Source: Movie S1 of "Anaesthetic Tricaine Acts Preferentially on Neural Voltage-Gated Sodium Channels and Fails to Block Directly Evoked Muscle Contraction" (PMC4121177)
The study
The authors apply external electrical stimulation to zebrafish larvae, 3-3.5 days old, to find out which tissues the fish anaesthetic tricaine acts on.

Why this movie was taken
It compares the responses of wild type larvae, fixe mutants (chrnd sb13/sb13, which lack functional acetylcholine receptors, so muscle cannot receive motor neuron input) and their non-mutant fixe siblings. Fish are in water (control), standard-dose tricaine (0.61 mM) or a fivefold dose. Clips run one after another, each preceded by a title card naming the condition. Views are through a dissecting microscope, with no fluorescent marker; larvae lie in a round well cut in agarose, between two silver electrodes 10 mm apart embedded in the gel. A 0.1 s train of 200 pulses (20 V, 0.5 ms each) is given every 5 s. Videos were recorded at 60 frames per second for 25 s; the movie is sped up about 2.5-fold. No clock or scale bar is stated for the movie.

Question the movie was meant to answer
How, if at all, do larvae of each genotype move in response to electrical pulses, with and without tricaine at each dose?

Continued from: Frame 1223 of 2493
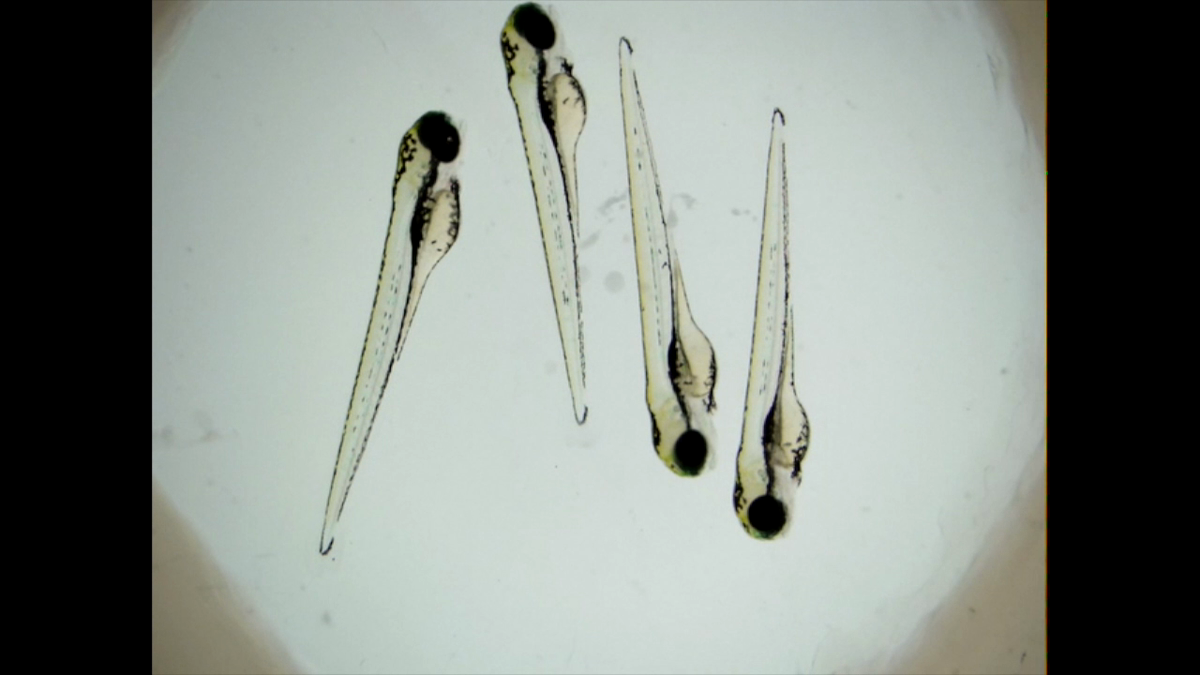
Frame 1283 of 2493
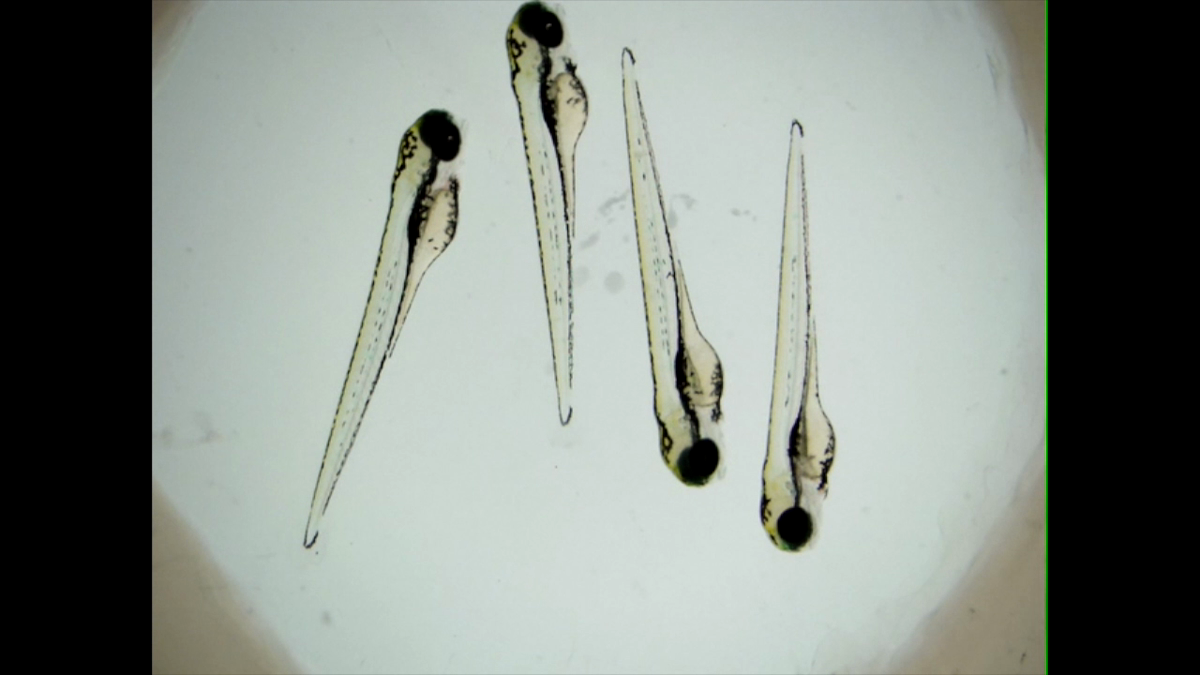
The trunk muscle of the tricaine-treated wild type larvae answers what is probably the next train with one more contraction, so muscle excitability is holding up across repeated stimulation in the drug. The two head-up larvae clearly arch toward the back, while the third rolls until its second eye shows. About ten frames later the bodies are almost straight, and soon all four lie still at slightly new angles.

The same dorsal arch keeps returning in these larvae, which supports left and right muscle shortening together, with dorsal fibres perhaps winning, rather than the left-right alternation of swimming. Relaxation probably follows as the fibres take calcium back up once the train ends. The stillness afterwards, about 30 frames, shows no spinal rhythm outlasting the stimulus, as expected if tricaine silences the circuits. Whether the field reaches the fibres directly or through unblocked motor axons remains open.

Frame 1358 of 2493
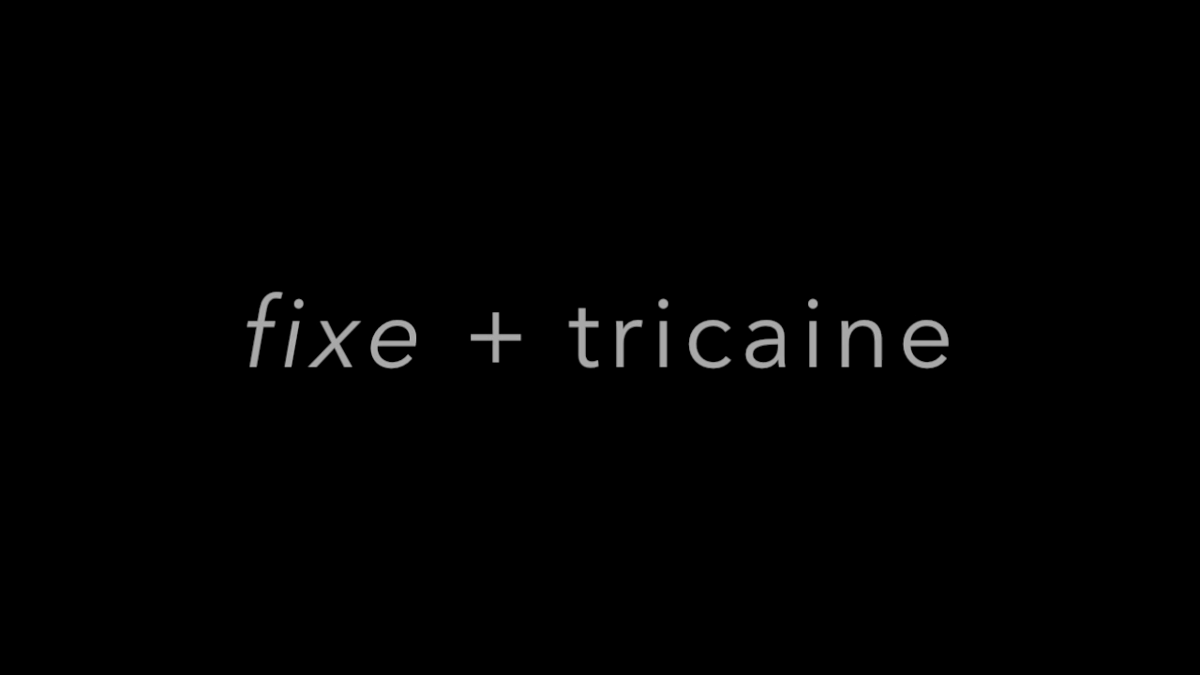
The trunk muscle of the wild type larvae in tricaine contracts once more at the end of their clip. Near frame 1286, on schedule for the next train, the two larvae with reversed heads arch toward the back while one of the others is lifted and rolled, and the clip stops before they relax. Excitability has therefore held up over every train shown, with the pair that bows most changing from one train to the next.

The card now announces fixe mutants in tricaine, which closes the route left open before. Even if motor axons escape the drug, muscle without working acetylcholine receptors cannot hear them. A dorsal arch like that of treated wild type would therefore point to direct excitation of muscle by the field, while stillness would suggest that the wild type twitch came through axons, or that the drug suppresses mutant muscle.

The wild type twitches show that contraction still works in tricaine, not that muscle sodium channels are spared. The field might depolarise fibres enough to trigger calcium release through the voltage sensors in their membrane, without a sodium action potential.

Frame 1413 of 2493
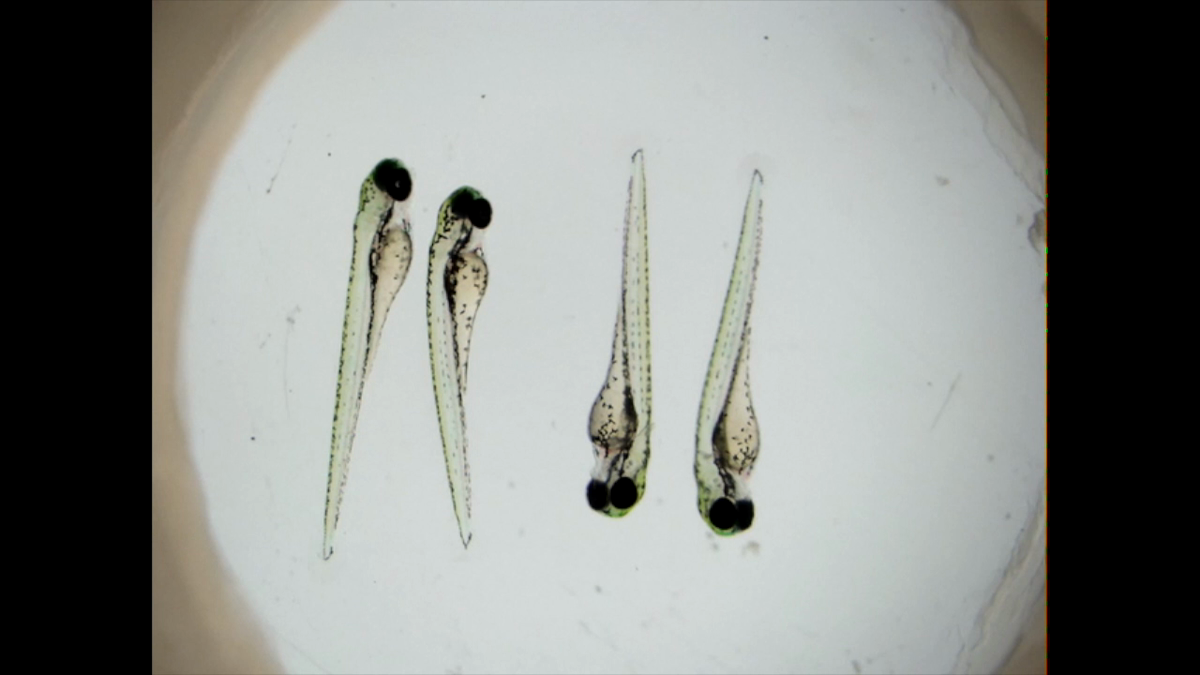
The fixe mutants in tricaine are at rest: over about 46 frames all four larvae keep the same posture and heading, with no twitch or drift. This is the expected baseline, because motor commands are blocked twice, by the drug upstream and by the missing acetylcholine receptors at the muscle. It does not yet test the muscle itself. The stretch is probably shorter than the roughly 60 frames between trains, so the first pulse may not have come, and a very brief twitch could also be missed.

The resting shape matters for what follows. The larvae lie largely on their sides, and two hold a slight curve with the back on the outer side, opposite to the dorsal arch of treated wild type. Since the curve does not change, it is probably passive body form rather than contraction. If the field excites mutant muscle directly and in the same pattern, these trunks should briefly straighten or arch toward the back.

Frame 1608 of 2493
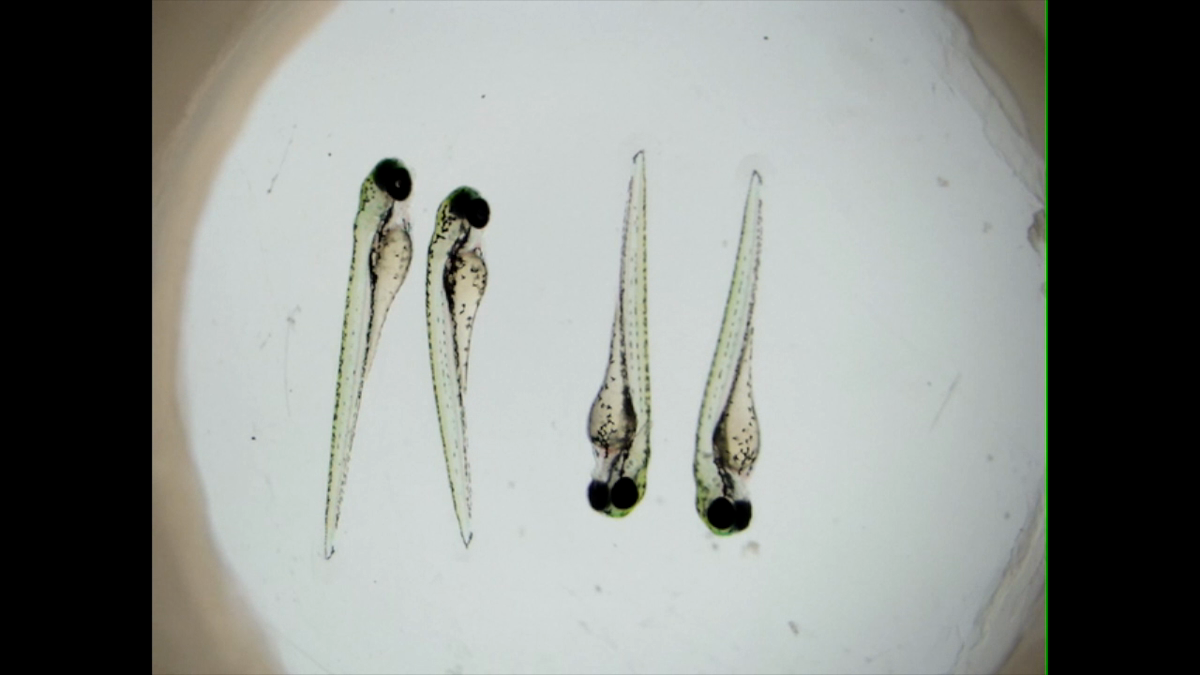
The trunk muscle of the fixe mutants in tricaine contracts with each train, weakly but on schedule, near frames 1416, 1481, 1543 and 1606. Each time the trunk bows slightly toward the back, by about 0.3-1% of body length, and relaxes within some 5 to 15 frames; between trains nothing moves. As in the mutants without drug, larvae with heads pointing one way respond most at the first and third trains and the reversed pair at the second and fourth, which rules out movement of the view or of the water.

Neither drug-spared motor axons nor spinal circuits can explain this, because muscle without working acetylcholine receptors cannot hear them. The field therefore excites the fibres directly, and tricaine at this dose does not make them inexcitable. No larva travels, as expected with motor commands blocked twice.

The bow is several times smaller than in mutants without drug or in treated wild type. Tricaine may partly depress the muscle, but differences in roll, in field strength or between animals could also contribute, and treated wild type might have had an added axonal part.

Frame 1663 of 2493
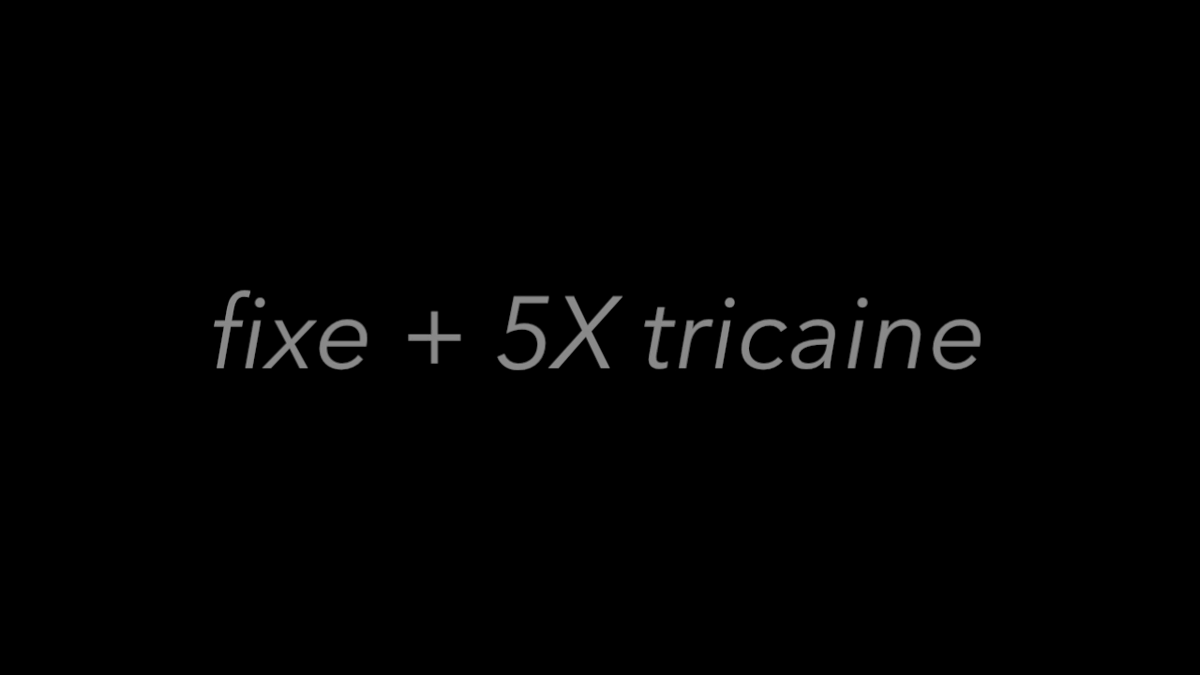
The trunk muscle of the fixe mutants in tricaine relaxes from its latest twitch: the pair that was bowed slightly toward the back returns almost to its resting line within about ten frames, and all four then lie motionless to the end of their clip. The rest of the stretch is shorter than one pulse interval, so it confirms only that these larvae make no spontaneous movement.

The card now announces fixe mutants in fivefold tricaine, about 3 mM. The higher dose asks whether tricaine also acts on muscle. Nerve input is already cut at the receptor, so extra drug can change a mutant response only at the muscle itself, probably by blocking its sodium channels more completely or by impairing later steps of contraction. The small, pulse-locked bow at the lower dose gives the test a baseline: a similar bow would show that muscle stays excitable even in this much drug, and a smaller one or none would argue for a direct action on the fibres.

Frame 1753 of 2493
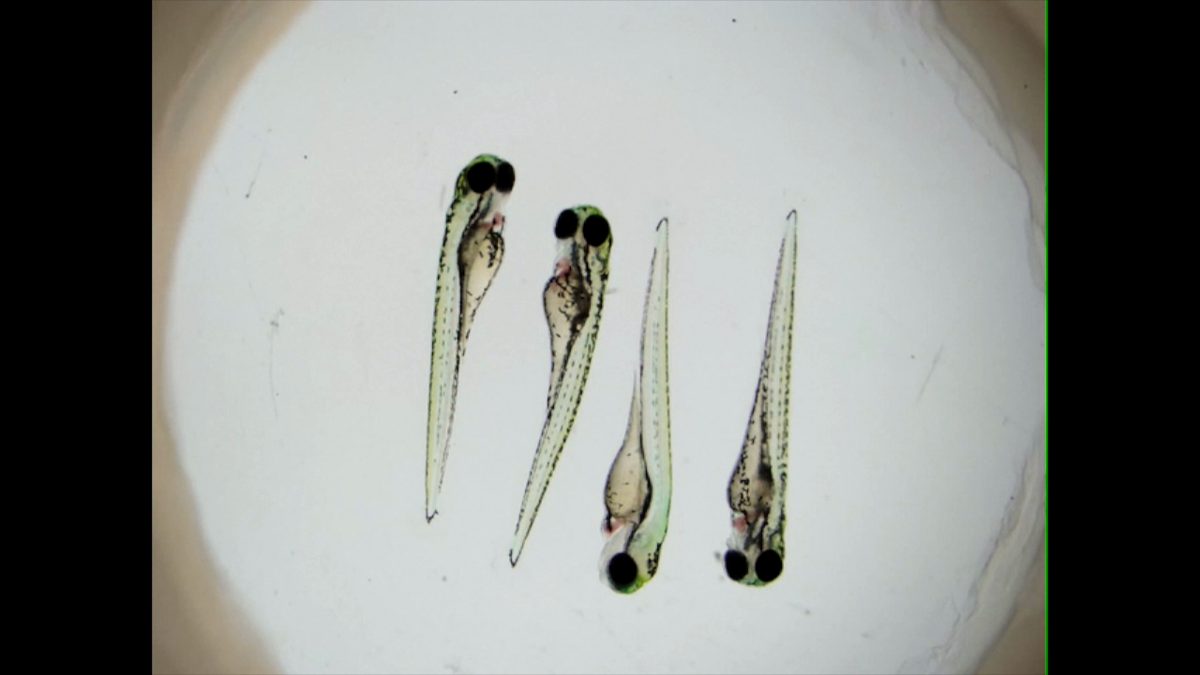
The fixe mutants in fivefold tricaine are at rest, with no motor command reaching their trunk muscle: all four keep the same posture and heading over the nearly 30 frames in which they are visible. This is only a baseline, because the stretch is about half of the roughly 60 frames between trains and may contain no pulse.

The trunks are nearly straight, without the dorsal arch of stimulated wild type, so the high dose has not itself driven a visible sustained contraction. Three larvae are rolled far enough to show both eyes, probably passive settling in animals that cannot right themselves. Blood tints the heart region in front of the yolk, and that region keeps changing from frame to frame while the trunk does not, so the hearts are probably still beating, though too coarsely sampled to give a rate. The trunks lie roughly parallel, two with heads reversed, so the field should meet their fibres at similar angles, making a shared twitch or shared silence easier to interpret.

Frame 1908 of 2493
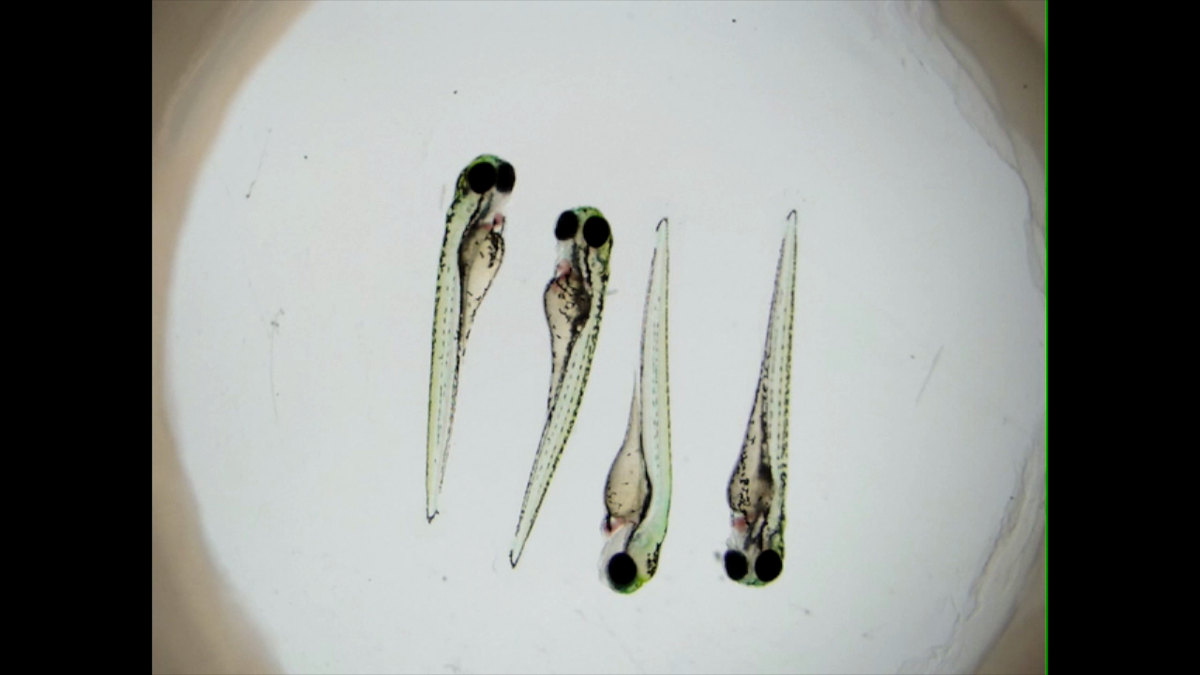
The trunk muscle of the fixe mutants in fivefold tricaine responds to the trains so weakly that the movement can barely be detected. Two or three trains fall in these 155 frames. Near frames 1826 and 1888 the trunks bow toward the back by less than 0.1% of body length and return, the pair with heads one way at the first of these and mainly the reversed pair at the second, with a doubtful trace near 1761. Timing, direction and the change of pairs match the stronger twitches at the standard dose, so these are probably remnants of the same direct muscle response. To the eye the larvae are still, and no lasting displacement builds up.

Mutant muscle in the standard dose bowed roughly ten times as far. Because nerve input was already absent, this drop is best explained by the extra drug acting on the fibres, most simply by blocking their sodium channels more fully, although it has not made them wholly inexcitable. Different animals and small differences in roll or field could account for part of the fall.

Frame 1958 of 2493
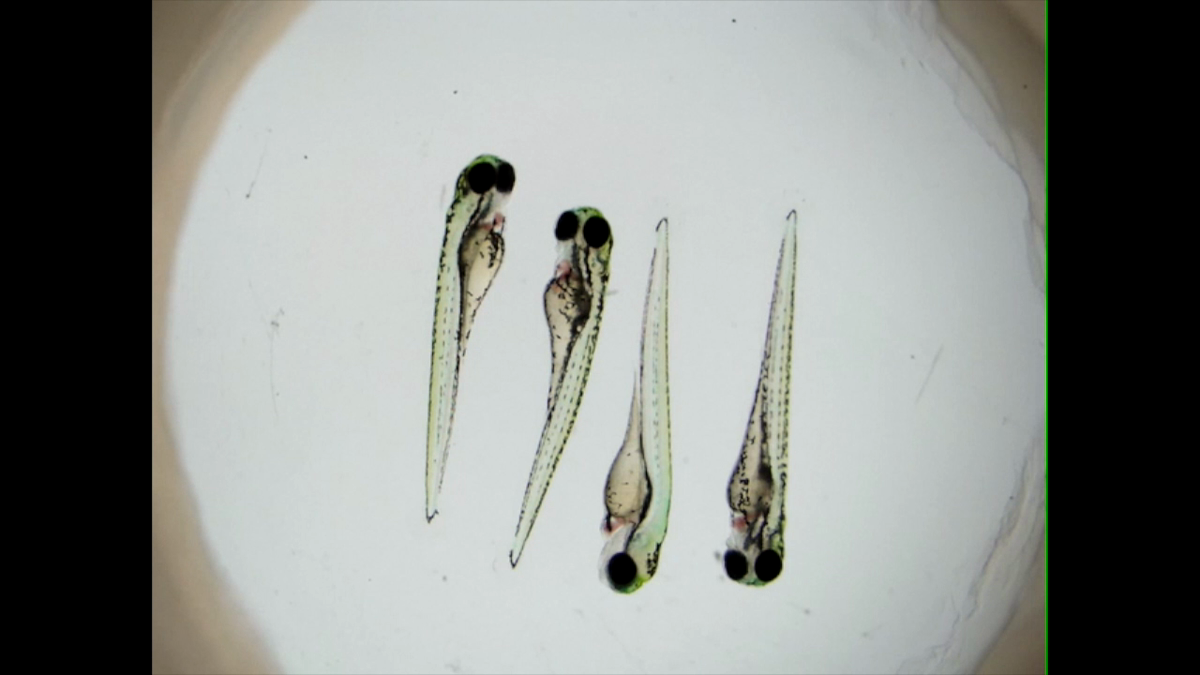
The trunk muscle of the fixe mutants in fivefold tricaine is almost silent through another train. Near frames 1951-1956, on the expected schedule, the two larvae with heads pointing the same way bow toward the back by about 0.1% of body length, the same pair that moved near 1826. The other two hold still, apart from a faint drift of one tail, and no larva rolls or changes place.

The return of the same faint bow two pulse intervals later, in the same pair and direction, makes it unlikely to be chance. It supports the view that this much drug leaves a small remnant of direct muscle excitation rather than abolishing it. The remnant is far below the bow of mutants at the standard dose, so the extra tricaine probably acts on the fibres themselves, with too few sodium channels left free for a strong contraction.

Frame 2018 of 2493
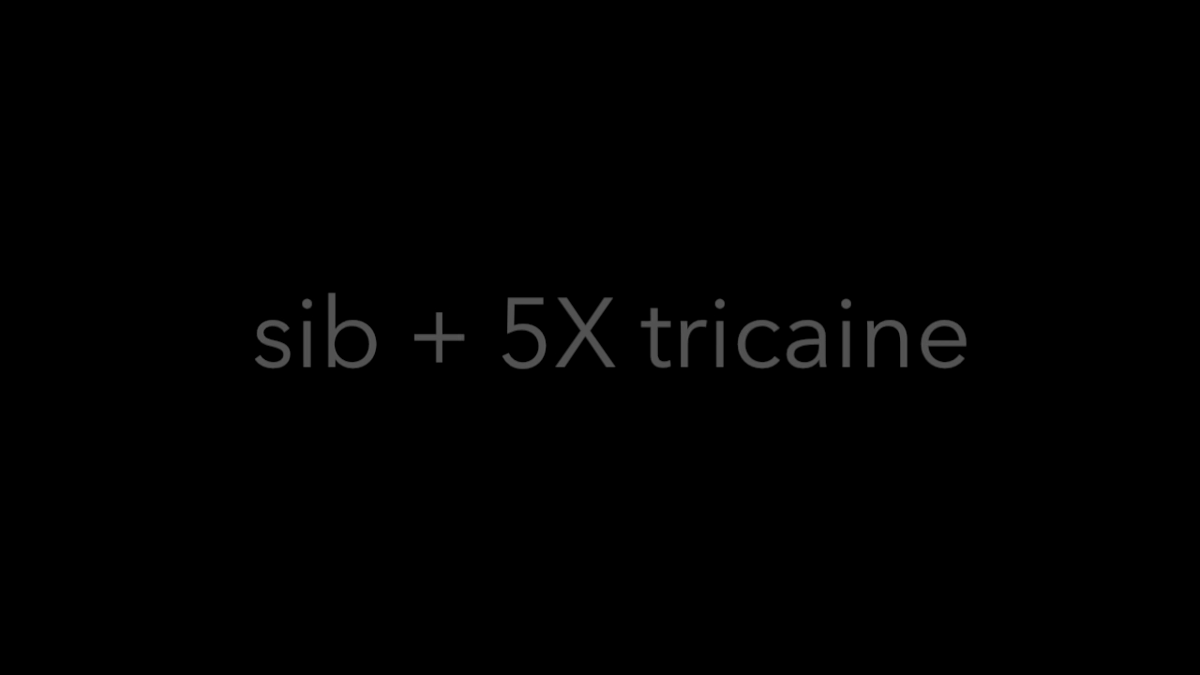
The trunk muscle of the fixe mutants in fivefold tricaine looks relaxed to the end of the clip, all four holding posture and tail line. The next train is due only at the very end, where the reversed pair shows at most a trace of a bow, too faint and too close to the cut to count. The quiet stretch before it fits the absence of spontaneous movement.

The card now announces siblings in fivefold tricaine, which removes the mutation as an explanation. Sibling muscle has working receptors and has developed with nerve input, so it compares with the wild type that arched strongly at the standard dose. A strong twitch in siblings would mean that the mutants' weak response at this dose reflects poor mutant muscle or a missing axonal part. A response as faint as the mutants' would mean that the extra drug itself suppresses contraction, probably by blocking sodium channels in the fibres, though loss of any surviving motor axon activity could contribute.

